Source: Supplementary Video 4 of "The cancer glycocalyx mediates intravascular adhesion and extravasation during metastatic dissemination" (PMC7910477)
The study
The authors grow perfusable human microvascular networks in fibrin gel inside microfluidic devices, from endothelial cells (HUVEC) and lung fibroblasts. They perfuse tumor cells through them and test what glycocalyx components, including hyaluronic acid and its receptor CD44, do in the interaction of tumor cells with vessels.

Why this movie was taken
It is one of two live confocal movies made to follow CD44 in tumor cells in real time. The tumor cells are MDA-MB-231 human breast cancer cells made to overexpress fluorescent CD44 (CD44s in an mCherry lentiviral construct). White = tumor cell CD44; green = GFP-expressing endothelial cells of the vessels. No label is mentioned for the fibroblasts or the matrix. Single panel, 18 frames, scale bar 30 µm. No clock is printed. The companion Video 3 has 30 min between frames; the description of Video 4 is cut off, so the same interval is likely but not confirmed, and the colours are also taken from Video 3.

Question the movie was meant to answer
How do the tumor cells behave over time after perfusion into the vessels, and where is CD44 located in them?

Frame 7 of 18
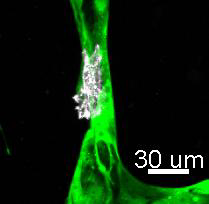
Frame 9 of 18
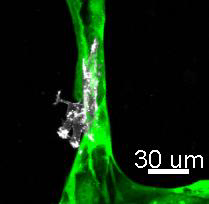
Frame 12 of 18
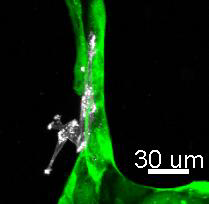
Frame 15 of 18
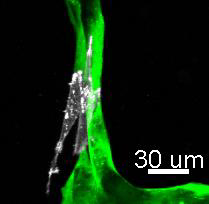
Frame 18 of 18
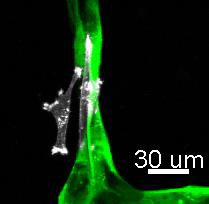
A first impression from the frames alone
The spindle cell's arm appears to reach past the opposite vessel wall at the narrowest point, as if clasping the vessel. Frames: a CD44-bright knob forms near the wall opposite the exit side (frame 13) and stays there. In frames 16-18 its spiky end projects slightly beyond the GFP outline. The vessel waist lies at the arm, about 7-8 µm wide at the end, and the tube flares toward the branch. The cell's upper tip and lower foot barely move over these frames, so it is anchored at three or more places. Inference: the cell either wraps around the outside of the vessel, like a pericyte, or spans the lumen and pokes through the far wall. Either could load or hold the constriction. Narrowing began before the arm was distinct, so the arm cannot be its only cause.

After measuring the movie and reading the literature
Escaping tumor cell's arm crosses its vessel
In one film, one breast cancer cell lying along the tiny vessel it escaped from sends an arm across to the other side, and in the last two frames its CD44-rich tip lies about 3 micrometres beyond the far edge; whether it goes around or through the vessel, or squeezes it, cannot be told.

This is one cell in one movie, and the tests that would settle the route and the force (depth sections, basement-membrane stain, cutting the arm) cannot be run here.

Two round tumor cells lodge in a narrow vessel segment, flatten and emerge on its left. One moves into the gel; the other becomes a spindle along the left wall. Does an arm of this spindle pass the right wall at the narrowest point?

In projection, yes. Against a wall fitted to rows free of CD44, the tip is 6 µm short in frame 10, 2 µm short in frame 13, level in frames 14-15, and 1.1, 2.7 and 3.4 µm beyond in frames 16-18. Round cells near the same wall never exceed it by more than 1.0 µm, so only frames 17-18 are clear. The knob joins the spindle's signal at moderate thresholds, but the second cell partly merges too, so ownership rests on appearance. The first reader was wrong that the knob stays put: it moves about 13 µm up the wall. The wall's own retreat contributes more to the crossing than arm growth does.

Squeezing is weakly supported. The wall bulged outward around the round cells, then bowed inward by 1.1-1.5 µm before the tip touched it, rose gradually to 2.4 µm, and levelled off while the tip went further. In Video 3 the single segment beside an extravasated cell also narrows with no arm reaching the far wall. Recoil or remodelling after cell exit is therefore enough to explain a waist.

The route is undecided. I lean to an outside, pericyte-like wrap: the lower foot is outside the endothelium on one side, the arm tip on the other, and the tip moves along the wall. Against it, GFP is lower at the knob, as a breach would give, though similar loss occurs under other cells. A part still inside the vessel and poking through remains a serious rival at about one in three.

The source paper cites this movie for protrusion and residence in the basement membrane. The passages and figures I examined do not mention or show a far-side arm or local narrowing. Pericyte-like spreading is known, as are vasoconstriction around intravascular breast tumor cells and glioblastoma processes that bend vessels. What is left as new is a single live example of a known posture, with cause and mechanism untested.

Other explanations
1. Part of the cell still in the lumen or wall pokes through the far wall, about 33%. For: CD44 over the vessel is continuous from when a round cell was inside (frames 6-13); low GFP at the knob; Video 3 leaves a CD44 remnant on the vessel side that later has spikes beside it. Against: tip movement along the wall; similar GFP loss under cells in frames 4-6 makes that sign non-specific.
2. A process lying over or under one face only, or belonging to the second cell, about 14%. Flat view cannot exclude it, and connectivity does not separate the two cells. Against: the end brightens at the wall and moves with it.
3. Halo, colour smear or GFP-poor endothelium, about 3%. Against: frames 17-18 exceed the round-cell control by about 1.7 and 2.4 µm.
For the waist the favoured rival is recoil or remodelling after the round cells leave: wall bulged outward in frames 1-5, inward from frame 8. Video 3, 1 of 1 segments beside an extravasated cell: GFP span narrows from 54-75 to 41-57 px (about 16 to 12 µm) at row 95 between frames 2 and 11, against 62-90 to 48-75 (about 21 to 20 µm) at row 140, without an arm reaching the far wall.

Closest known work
Nearest opened: PMC4822155, melanoma cells elongated on the outer surface of mouse brain microvessels (pericytic mimicry). Same: outer-surface spreading. Differs: brain, injected outside vessels, no single-cell live crossing arm in the passages read.
PMC7910477 (source, opened in part): same movie; protrusion and basement-membrane residence; no far-side arm.
PMC7016729 (review, opened at passages): summarises Er et al. 2018, disseminated cells spreading pericyte-like on capillaries via L1CAM/ILK/YAP-MRTF; the primary paper was not opened.
PMC6699134 (opened at passages): 4T1 breast cells in mouse brain vessels; vasoconstriction in 9% of tumor cell-containing microvessels, plugs in 85%, before exit. Differs: cell inside, no clasping.
PMC4102477 (opened at passages): glioblastoma extensions bend vessels and alter pericyte contraction. Closest for a tumor process reshaping a vessel; different cell type and mediator.
Left as new: one live example of an extravasated cell whose CD44-rich process passes the far edge of its exit vessel.

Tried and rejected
Whole-image registration for drift: dominated by the fixed scale bar and real vessel motion, so tip positions were taken relative to the local wall. First overhang measure started below the tip's row and gave about 0-0.7 µm for frames 16-18; replaced by the wall fit. Row-wise GFP width and total GFP: unreliable where white hides green and strands join. GFP minus CD44 as a pore test: low at the knob but also under cells elsewhere and limited by saturation. Sharp wall indentation at contact: not found. Connectivity to assign the arm to one cell: inconclusive. Searches for a lumen-spanning or far-wall arm: no match.

